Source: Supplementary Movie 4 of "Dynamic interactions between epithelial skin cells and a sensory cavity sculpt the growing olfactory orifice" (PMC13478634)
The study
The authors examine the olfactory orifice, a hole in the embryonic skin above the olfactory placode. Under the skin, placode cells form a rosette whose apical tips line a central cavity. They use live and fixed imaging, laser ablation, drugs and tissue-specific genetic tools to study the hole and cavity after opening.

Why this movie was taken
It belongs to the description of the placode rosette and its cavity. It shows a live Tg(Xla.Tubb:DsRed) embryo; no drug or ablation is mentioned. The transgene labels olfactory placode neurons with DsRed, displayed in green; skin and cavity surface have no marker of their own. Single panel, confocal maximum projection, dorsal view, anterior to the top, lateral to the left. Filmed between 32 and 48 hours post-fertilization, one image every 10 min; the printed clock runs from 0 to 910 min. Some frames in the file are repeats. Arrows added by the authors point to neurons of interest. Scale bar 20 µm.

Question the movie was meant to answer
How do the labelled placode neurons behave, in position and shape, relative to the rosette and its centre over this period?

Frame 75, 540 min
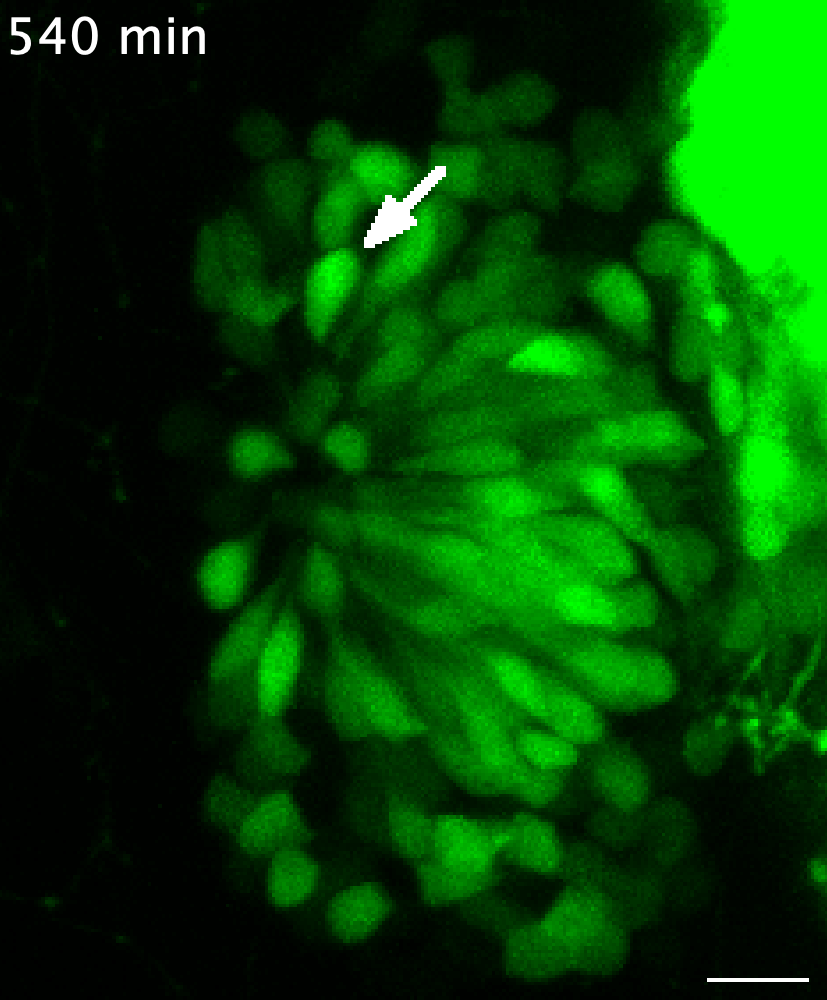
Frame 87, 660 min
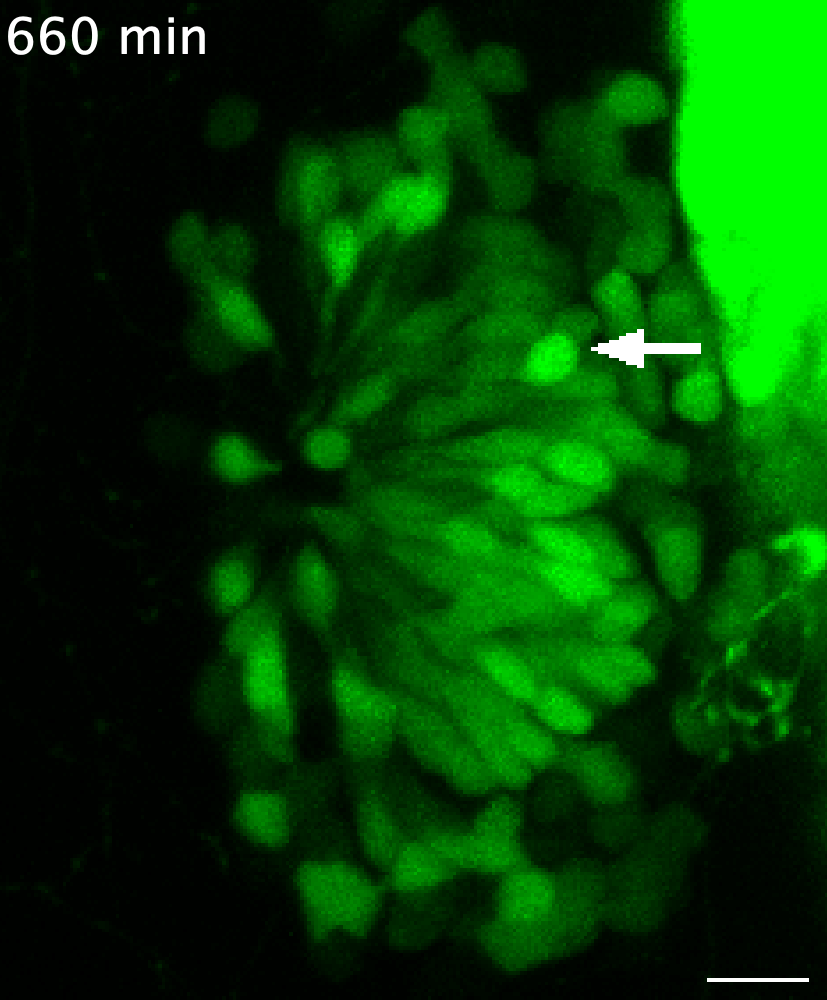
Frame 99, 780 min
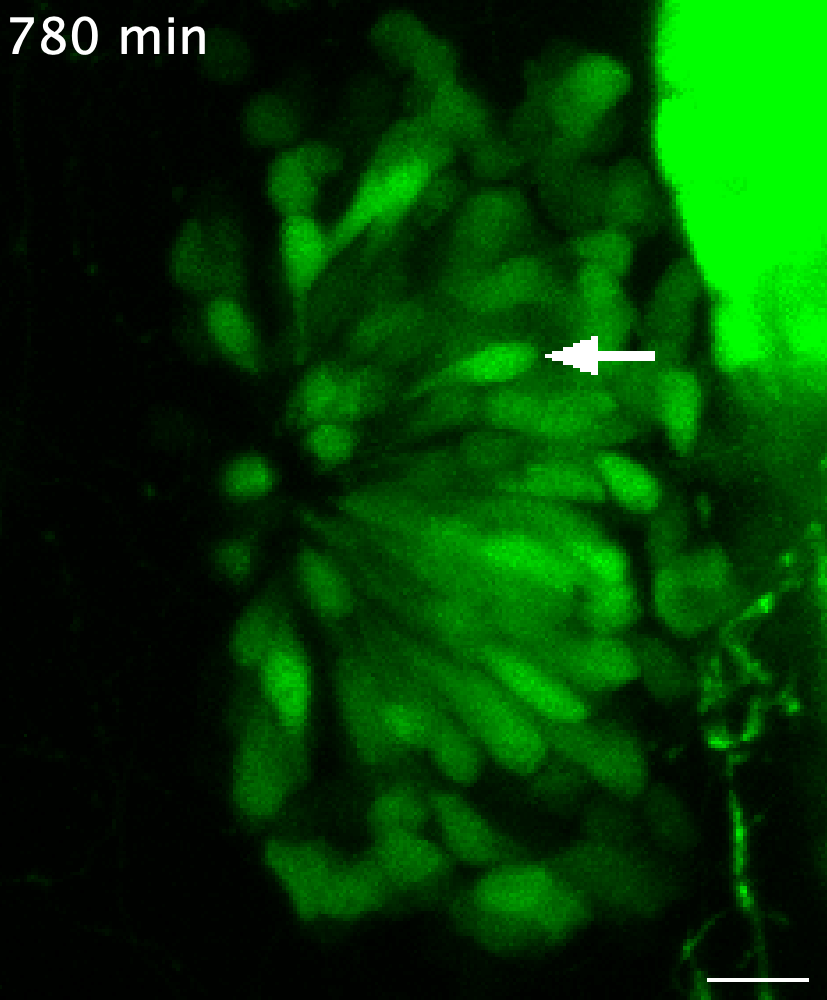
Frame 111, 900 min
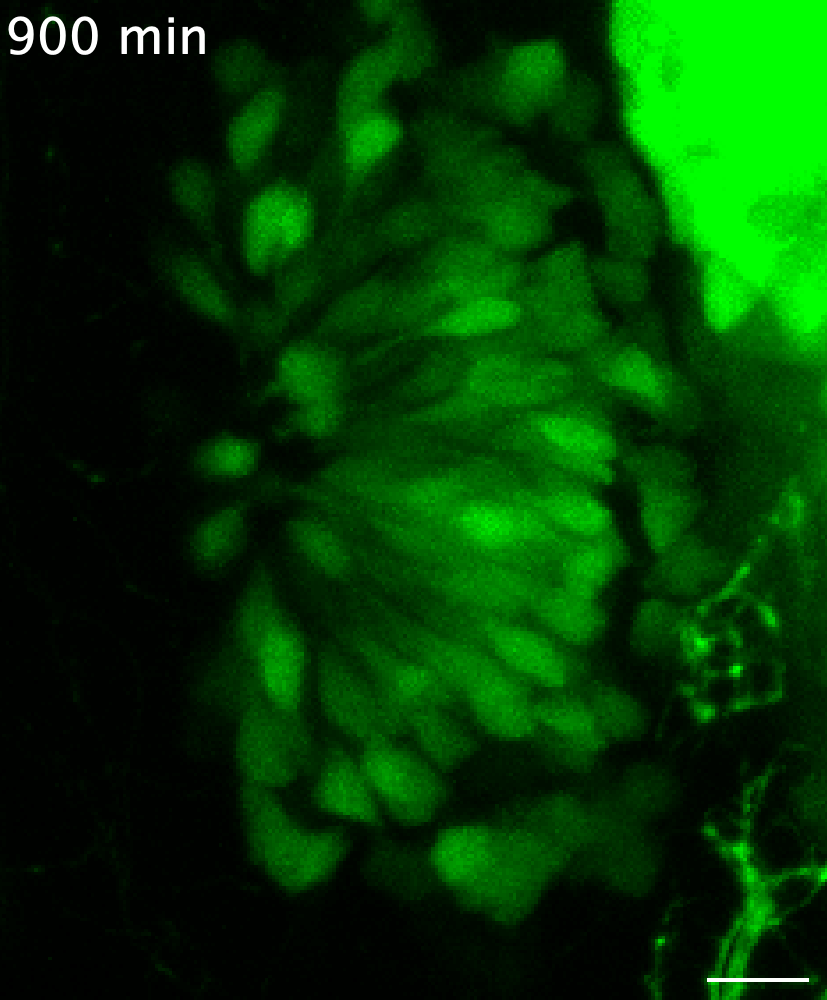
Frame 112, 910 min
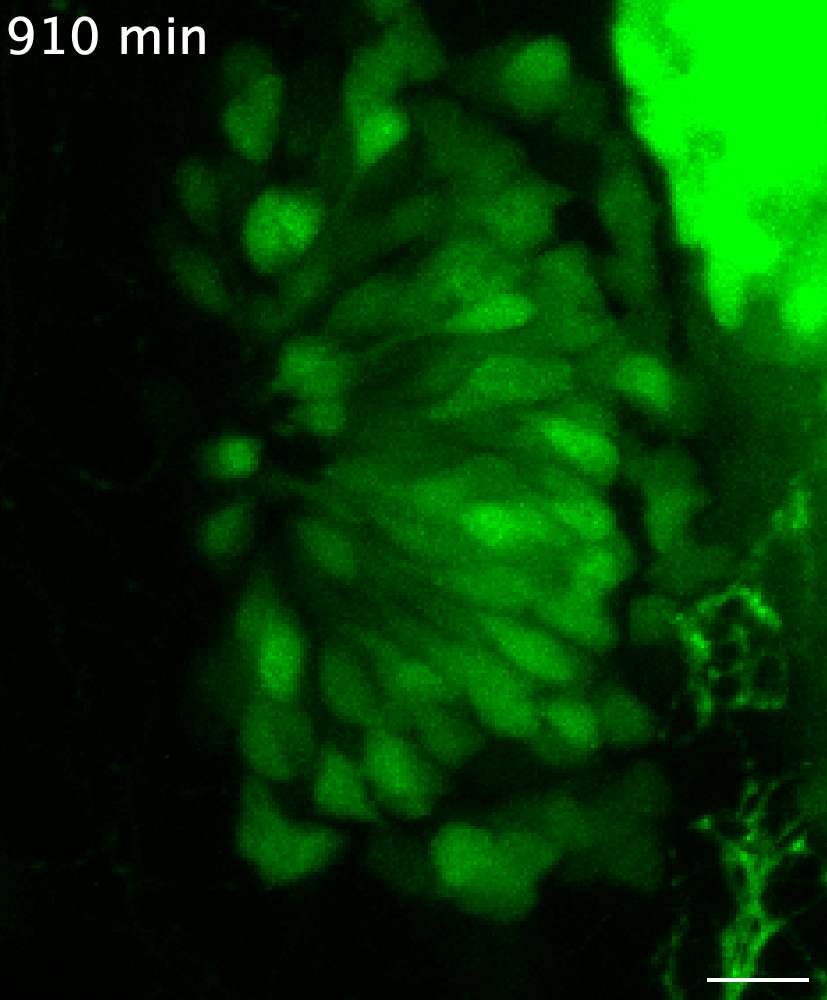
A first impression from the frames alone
One neuron lengthens its process in two modes: tip advance, then soma retreat. Seen: from 800 to 840 min the tip advances about 5 µm while the soma holds its distance. From about 850 to 900 min the soma backs away about 5 µm, neighbours do not, and the process thins and dims. Inference: the switch could mark the moment the tip catches on the apical surface, after which the soma is free to move back to its final layer.

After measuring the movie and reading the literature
Nose neurons move inward, then cell bodies retreat
In one zebrafish embryo, 3 of 6 neurons marked as joining the developing nose had cell bodies that clearly backed away (about 4-13 µm) from the centre after reaching toward it, and in 1 of the 6 a growing process tip was seen to arrive first.

A neuron joining the olfactory rosette must place a dendrite tip at the central cavity and a cell body in the surrounding layer. The first reader proposed that one arrowed neuron does this in two modes, and that the switch marks its tip catching on the apical surface.

The test of that cause cannot be run here: the movie is a single-channel projection without apical marker or depth, and at the turn the tip disappears into brighter cells. Contact was seen in none of six cells.

The movements are real. In the reported cell the swollen tip closes on the rosette centre from 11.3 to 5.5 µm between 800 and 850 min, with the soma level near 33 µm until 840 min. The soma then backs away to 36-38 µm. Local tissue moved -0.1 µm (median of 46 patches) against +5.2 to +6.5 µm for seven of eight patches on the cell. The reader's 'neighbours do not' needs narrowing: 5 of 157 patches moved as far, two bordering the cell. The process fades more than stretching alone explains, so thinning and depth cannot be separated.

I then measured all six arrowed cells. Three show a clear soma retreat: this one, the anterior cell (28.3 to 38.8 µm) and a posterolateral cell (34.8 to 47.6 µm). Two drift outward slowly with reference-dependent size, and one has no retreat of its own. In the other two clear cells the soma first moved inward itself. Thus the two-mode sequence holds in one of six; the shared feature is the retreat, in three of six, all from one embryo. No other movie follows labelled neurons in time.

An anchored tip with soma withdrawal would fit. So would passive pushing by arriving neighbours: the posterolateral cell retreats as another neuron settles beside it.

The paper reports that neurons intercalate and send dendrites inward, counts apical tips, and draws cells joining from below; its figures for this section, Fig. 3, Fig. 6 and Supplementary Fig. 3, show no retreat. The nearest precedent is the C. elegans amphid rosette, where tips advance and cell bodies then leave; axons in this same placode also lengthen behind departing somata. What remains new is a soma reversal during entry into a vertebrate olfactory rosette, in a few cells. Z-stacks with a junction marker in more embryos would decide whether contact precedes retreat.

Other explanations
1. Rosette drift. For: the tissue moves 2-6 µm in the frame. Against: measured inside the rosette; local patches -0.1 µm. 0.05.

2. Depth change or tilt in projection. For: no z data; the process fades. Against: displacements of 4-13 µm in three cells in three sectors, somata still bright in A. Main cause 0.15; cannot be excluded.

3. Fading by sinking or occlusion rather than thinning. For: contrast drops from 34 to 10 while length grows about 20% (850-890 min), so stretching alone is insufficient. Against: the background beside the shaft stays dark. Undecided.

4. An unseen filament made apical contact earlier. For: very thin filaments would be faint; in B and E the processes already pointed to the centre before the turn. Against: nothing ahead of A's tip. For A 0.15; for B and E open, perhaps 0.4.

5. Passive soma displacement by neighbours or incoming cells, unrelated to contact. For: established earlier in this placode (PMC5561127); in E the retreat begins as bright arrowed cell C settles alongside. Against: most local tissue near A does not move out. As driver 0.4.

6. Interkinetic-type nuclear movement. For: inward-then-outward movement in B and E. Against: labelled neurons; no division noticed at the turns, though not systematically scored. 0.1.

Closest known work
Nearest: PMC6400498 (opened). C. elegans amphid neurons form a rosette; dendrite tips move anteriorly while cell bodies stay largely stationary, then cell bodies move away and lengthen the dendrites. Same: the two-step order of cell A. Differs: worm, collective, tips carried by epidermis. Left as new: the order in a vertebrate olfactory neuron (1 cell), and inward-then-outward soma movement during rosette entry (3 cells, one embryo).

PMC5561127 (opened): same organ, earlier; axons lengthen as somata leave held tips, largely passively. Differs: axon, opposite pole.

PMC9064291 (opened): mouse olfactory dendrites grow apically with the soma staying basal. Differs: no soma retreat in the passages read.

PMC3601810 (opened): cells ingress into the zebrafish olfactory epithelium and become teardrop-shaped. Differs: no tip or soma kinematics in the passages read.

PMC11666240 (opened): placode and axon defects in laminin mutants; no dendrite kinematics in the passages read.

PMC8356022 (abstract only): photoreceptor nuclei move apically, then more slowly basally, probably passively.

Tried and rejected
- First soma segmentation merged with a neighbour after 880 min; replaced by a bounded centroid.
- Automatic tip threshold failed at 790, 860-870 and 900-910 min; values after 850 discarded.
- Drift as the explanation: rejected. For 800-840 min only two patches on the cell survived, so that phase rests on centroids and tip tracks.
- A process ahead of the tip: none detected; the same strip readily shows the shaft.
- First track of cell E jumped to cell C after 450 min; redone with a tighter bound and checked by eye.
- Cell C: 38.0 to 43.7 µm, 390-510 min, gradual. D2: 28.2 to 35.3 µm from the centre but 19.7 to 21.2 (peak 24.2) from a neighbour. D1: 22.9 to 15.9, then 19.5 µm, matched by reference movement; no retreat of its own. None counted.
- The earlier claim that neighbours do not move was narrowed: 5 of 157 patches do.

